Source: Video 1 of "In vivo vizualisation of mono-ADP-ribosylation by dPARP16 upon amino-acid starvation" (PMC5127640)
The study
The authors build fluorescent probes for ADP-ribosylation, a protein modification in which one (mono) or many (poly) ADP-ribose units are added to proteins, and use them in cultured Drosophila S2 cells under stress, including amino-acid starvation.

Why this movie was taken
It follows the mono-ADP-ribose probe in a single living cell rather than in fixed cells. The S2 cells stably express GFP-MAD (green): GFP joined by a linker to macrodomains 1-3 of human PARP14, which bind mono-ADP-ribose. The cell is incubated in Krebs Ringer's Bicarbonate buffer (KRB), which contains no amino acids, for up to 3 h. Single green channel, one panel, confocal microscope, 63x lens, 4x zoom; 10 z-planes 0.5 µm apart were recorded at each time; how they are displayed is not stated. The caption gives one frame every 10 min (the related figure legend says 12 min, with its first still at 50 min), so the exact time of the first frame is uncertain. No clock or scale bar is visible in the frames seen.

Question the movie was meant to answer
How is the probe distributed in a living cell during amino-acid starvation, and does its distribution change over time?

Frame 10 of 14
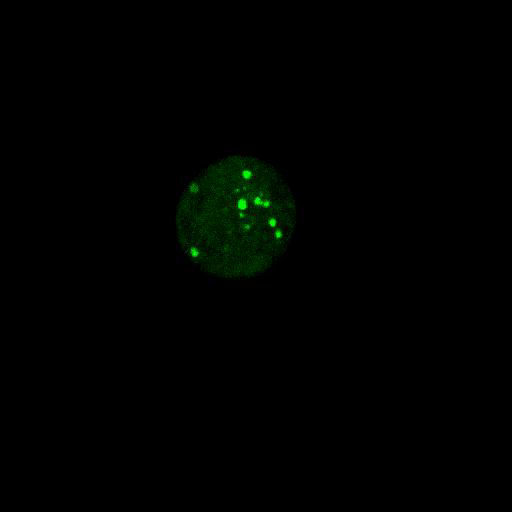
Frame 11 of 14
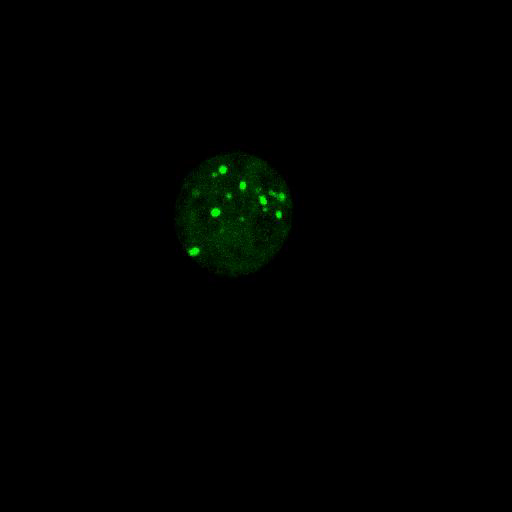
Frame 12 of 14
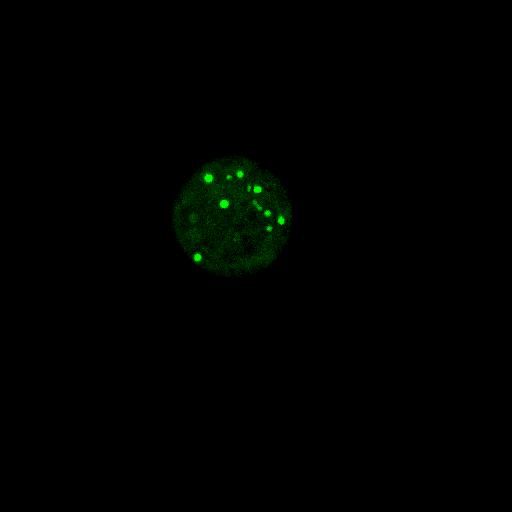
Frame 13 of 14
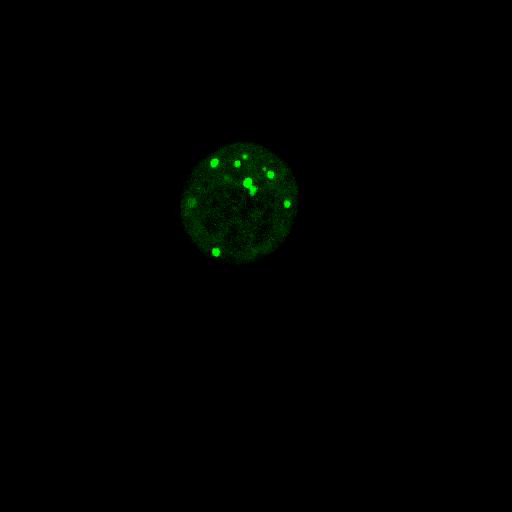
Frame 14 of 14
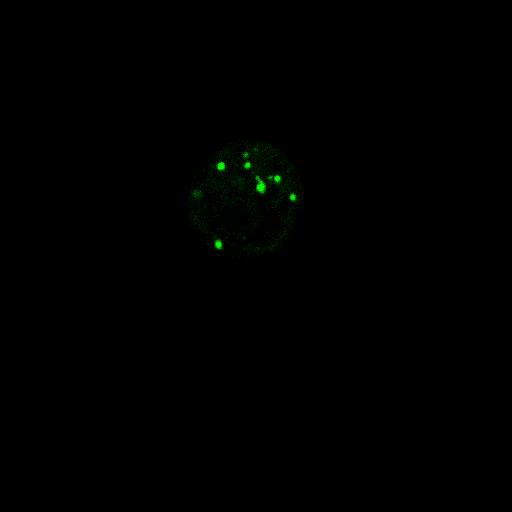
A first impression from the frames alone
The dispersed probe falls abruptly while the foci stay bright. Seen: between the last two frames the dispersed pool becomes very faint everywhere, back near its level in the first frames. The prominent foci stay sharp and bright, in largely matchable positions, and the cell keeps almost the same width. Established: a soluble protein leaks quickly from a permeabilised cell, while slowly exchanging assemblies or membrane-bound contents can be retained. Inference: the cell may have lost membrane integrity or degraded its free probe, which would show that foci exchange slowly with the pool. Nearly saturated foci would also look unchanged after a simple drop in gain or display level, so this is a strong lead and not a result. Massive recruitment into foci is unlikely because no matched focus visibly grows.

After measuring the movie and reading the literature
Diffuse probe drops abruptly; foci mostly keep theirs
In the last frame of a movie of one starved fly cell, about three quarters of the dispersed probe signal disappears while the bright spots lose about a quarter; this is not a simple display change, but whether the cell leaked was not tested.

No test of membrane integrity exists for this movie, and there is one cell, one transition and no later frame. The cause is therefore untested; what follows separates what is seen from what is inferred.

Seen. The dispersed mono-ADP-ribose probe, steady at 22-25 grey levels over frames 10-13, falls to 6.4 in frame 14, at the rim and inside alike. The pattern of spots persists: 9 of 9 pair between the two frames, against at most 6 in 300 random patterns.

The first reader worried that saturated spots would hide a gain drop. This was partly right: 9 of 9 spots dim, to a median 0.75 (bootstrap 0.67-0.89). The preceding interval gave 1.02, but that pairing is weak. Two of the three unclipped spots keep 0.75 and 0.72 while the pool keeps 0.27; the third and faintest keeps 0.42. One common factor cannot explain all this. Pixel noise is a second test: for its brightness, frame 14 is as noisy as earlier frames. Scaling, offsetting or gamma-correcting frame 13 gives the wrong noise, and fewer photons is consistent. Projecting fewer planes does not fit either.

Inferred. Leakage through a failing plasma membrane is the simplest account, because soluble protein escapes and assemblies stay. About 9% of control cells are lost by 3 h in KRB by trypan blue. Against it, the same cell showed an equally faint pool beside a saturated spot in frames 3-5 and then a strong pool, while a fixed cell at 1 h has a substantial one. The pool in this movie may depend on depth or focus. I put selective real loss at about 50% and an optical cause at about 33%.

If it is leakage, the probe in this cell's spots would exchange slowly with the cytoplasm. That would be expected: the same laboratory showed inefficient exchange of Sec bodies by FRAP, and yeast stress granules persist in digitonin. What is left as new is only a hint for GFP-MAD spots.

The paper does not report the event. Fig 2D leaves out frame 14, and its 170 and 182 min stills match movie frames 13 and 11, so figure and movie order disagree; frame 14 still matches frame 13 best. Fig 2-S1 holds only probe designs. The decisive check is the original z-stack, then a repeat with a membrane dye and an inert red protein, and FRAP of whole GFP-MAD spots.

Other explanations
1. Optical change at the last time point (z drift, depth, cell tilt, laser power), about 33%. For: the pool rises more than tenfold from frames 1 to 10 without explanation although a fixed cell at 1 h KRB shows a substantial pool; all nine foci dim, which could be a common factor. Against: a uniform loss would take foci to 0.27, but 9 of 9 exceed it (0.42-0.90); a z shift should lose or gain foci unevenly, but none is lost.
2. Display gain, offset or gamma alone, about 4%: contradicted by variance/mean; movie compression is a caveat.
3. Fewer planes in a projection, about 4%: simulated maximum projection from 10 planes to 1 gives about 23 to 16 and changes variance/mean about threefold; neither is seen. Whether the movie is a projection is not stated.
4. Degradation of free probe, or pH quenching with foci shielded, about 6%: untested; abrupt after four nearly flat frames.
5. Recruitment into foci, about 1%: 9 of 9 fitted foci fall.
6. Photobleaching, about 2%: pool nearly flat in frames 10-13, then abrupt.

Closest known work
Nearest, PMC4270098 (opened, passages): same lab, S2 cells in KRB. FRAP of Sec bodies (Sec23, Sec16) recovers only to about 10% after whole-body bleaching, i.e. inefficient exchange with the cytoplasm. Same: starvation assemblies exchanging slowly with the pool. Differs: deliberate FRAP, n = 3 bodies, not GFP-MAD spots, no pool loss. Left as new: only an untested hint, in one cell, that GFP-MAD spots behave alike.
PMC5127640 (source, opened): spots overall stable, non-membrane-bound, reversible within 30 min of refeeding; no pool loss or exchange measured.
PMC4522596 (opened, passages): yeast stress granules persist in digitonin-treated cells. Differs: deliberate treatment, other organism and proteins.
PMC6294780 (opened, passage): single-cell imaging of terminal membrane rupture in pyroptosis; no assembly.
PMC12418099 (abstract only): digitonin removes cytosolic proteins, organelles preserved.
No paper found on GFP-MAD focus retention.

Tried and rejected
Gain, offset and gamma changes simulated from frame 13: none gives frame 14 noise. Uniform photon loss: 9 of 9 foci keep more than the pool. Fewer projected planes: rejected by simulation. Recruitment: foci fall. Chance pairing of foci: rejected, p = 0.003.
Went against my reading or weakened it: pairing of 12 to 13 is no better than the mirror control, so the 1.02 baseline is tentative, and single foci there vary up to 1.62; fits of clipped foci depend on the width model (0.54-1.19 with free widths); faintest focus keeps 0.42; equally faint pool in frames 3-5; frame order conflicts between figure and movie. An earlier statement that 25% is an upper limit on probe escape is withdrawn, since focus losses vary and timing is unknown.

